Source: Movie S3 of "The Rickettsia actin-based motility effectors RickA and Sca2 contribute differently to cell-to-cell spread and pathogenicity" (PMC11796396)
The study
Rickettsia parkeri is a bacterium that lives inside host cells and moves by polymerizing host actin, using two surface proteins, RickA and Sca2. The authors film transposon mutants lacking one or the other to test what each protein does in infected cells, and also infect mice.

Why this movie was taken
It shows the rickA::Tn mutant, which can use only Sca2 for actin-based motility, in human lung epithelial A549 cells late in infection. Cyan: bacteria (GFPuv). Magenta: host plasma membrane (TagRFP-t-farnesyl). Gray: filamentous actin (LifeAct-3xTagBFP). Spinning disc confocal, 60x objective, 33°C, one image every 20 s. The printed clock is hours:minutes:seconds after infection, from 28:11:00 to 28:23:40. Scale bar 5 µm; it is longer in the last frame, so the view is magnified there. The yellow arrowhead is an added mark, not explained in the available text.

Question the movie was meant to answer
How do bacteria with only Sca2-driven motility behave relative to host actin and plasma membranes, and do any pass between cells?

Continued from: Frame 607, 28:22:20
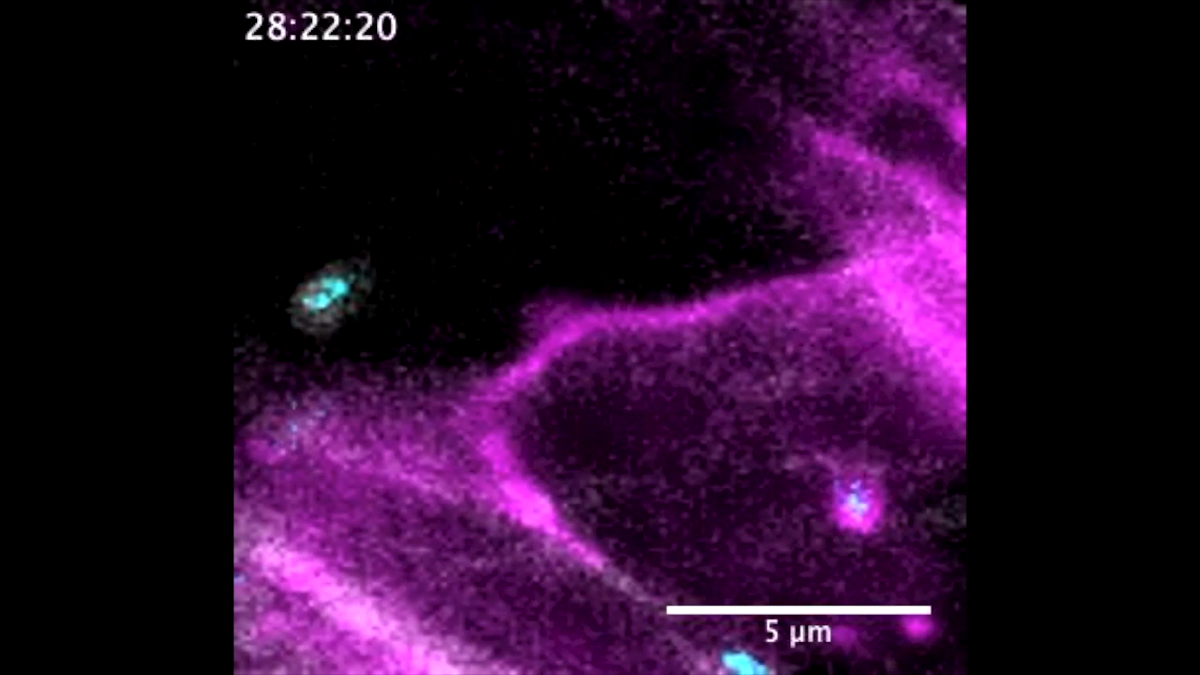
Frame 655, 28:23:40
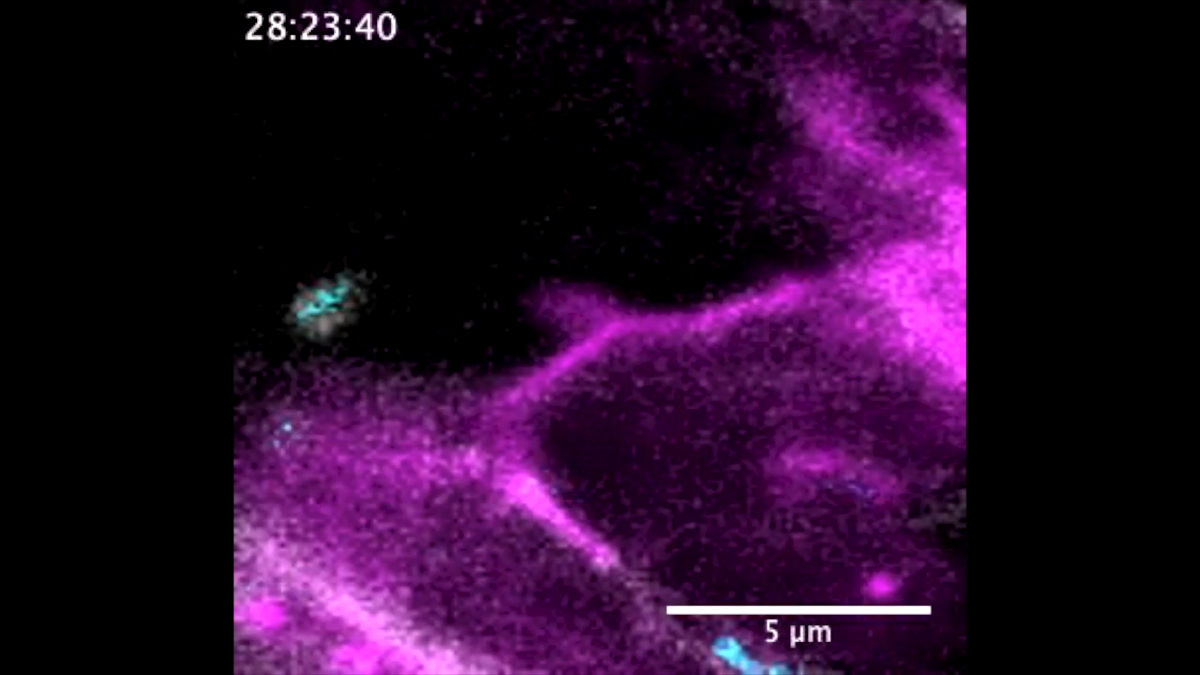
The transferred bacterium's membrane compartment is losing its closed outline, but its release into the recipient cytosol is not established. The compact farnesyl halo weakens from 28:22:40 and becomes a faint, uneven patch about 2.5 µm long, with dim GFPuv along one side. A vacuole opening up could look like this, but GFPuv fades too, so a rod tilting or sinking out of focus is at least as likely. The bacterium stays nearly in place without a LifeAct tail, so Sca2-driven motility has not visibly resumed. The bright farnesyl vesicle nearby carries no GFPuv and was already separate, so it is probably not a shed fragment of this vacuole.

In the donor region, the actin-clouded bacterium swings upright and back with almost no net advance. LifeAct briefly gathers around one pole at 28:23:00–28:23:20, but never becomes a trailing tail, so polar actin alone is not producing sustained propulsion.

The movie thus supports Sca2-driven motility followed by apparent passage between cells without RickA; completion of spread into the cytosol remains unshown.

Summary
*R. parkeri* moves by building host actin at its surface; without RickA, propulsion should depend on Sca2. From 28:11:00 to 28:11:40, one bacterium crossed much of a host cell at about 0.6 µm/s, visible at the tip of a long LifeAct track at 28:11:20. After a sharp turn it reached a farnesyl-bright neighbour at 28:13:00. It stalled and the track faded oldest part first, so filaments disassemble within a minute or two. Shortly before, a second bacterium had run along the same border and stopped in the donor region. By 28:14:40 the lead one had restarted with a dense new tail along the neighbour's edge; by 28:15:20 it had stalled again and lost most of that tail. It then apparently entered the neighbour in a short, farnesyl-lined protrusion without a tail. From 28:16:20 it lay deeper in a membrane compartment that drifted slowly until 28:20:00. Bacterium and halo dimmed by 28:23:40, without resumed motility. Most other bacteria had no tail.

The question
The movie answers this partly. Bacteria without RickA can make long actin tails and move fast (28:11:00–28:11:40), but assembly is intermittent and most bacteria are tailless. At the neighbour's membrane, one bacterium stalled, restarted, then lost its tail (28:14:00–28:15:20). It apparently passed into that cell: 28:15:40 shows the membrane-wrapped signal, and 28:20:00 shows it enclosed deep inside. Identity rests on one 20 s gap in a single focal plane. The neighbour probably also held a mobile, haloless bacterium near the contact (28:15:00), so a swap is possible, although only the deeper bacterium was wrapped once both were visible. Spread without RickA agrees with earlier work (PMC8428839). Neither pinching off nor escape into the cytosol is established, as dimming by 28:23:40 could be loss of focus. One event, without wild type or *sca2* mutant alongside, cannot give spread frequency.

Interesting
1. Border contact had different outcomes: one bacterium glided along it and stopped in the donor region; another lost its tail, restarted, then lost it again and apparently entered. Contact may stop assembly, with entry depending on where or how the bacterium engages the membrane. The sequence is fairly certain, the cause is not. Test: score many contacts in fast z-stacks, with labelled Sca2 and border tension lowered.

2. A donor-region bacterium stayed in a LifeAct cloud and rotated with almost no advance (28:20:00–28:23:40). Actin clouds around *R. parkeri* have been reported (PMC9237051). Sca2 may be poorly polarized, or host factors may assemble this actin. The behaviour is clear, the mechanism a guess. Test: stain Sca2 after live imaging, and inhibit Arp2/3.

3. The transferred bacterium kept a membrane halo for at least 5 minutes, then the halo became uneven. In the companion movie of RickA-driven spread, a bright enclosure also lasts about 5 minutes before becoming a diffuse haze, but it forms from a much longer protrusion. Escape may be slow, or the bacterium may have tilted out of focus. Confidence in enclosure is moderate, in rupture low. Test: label donor and recipient membranes differently, add a galectin damage reporter, and compare wild type in z-stacks.

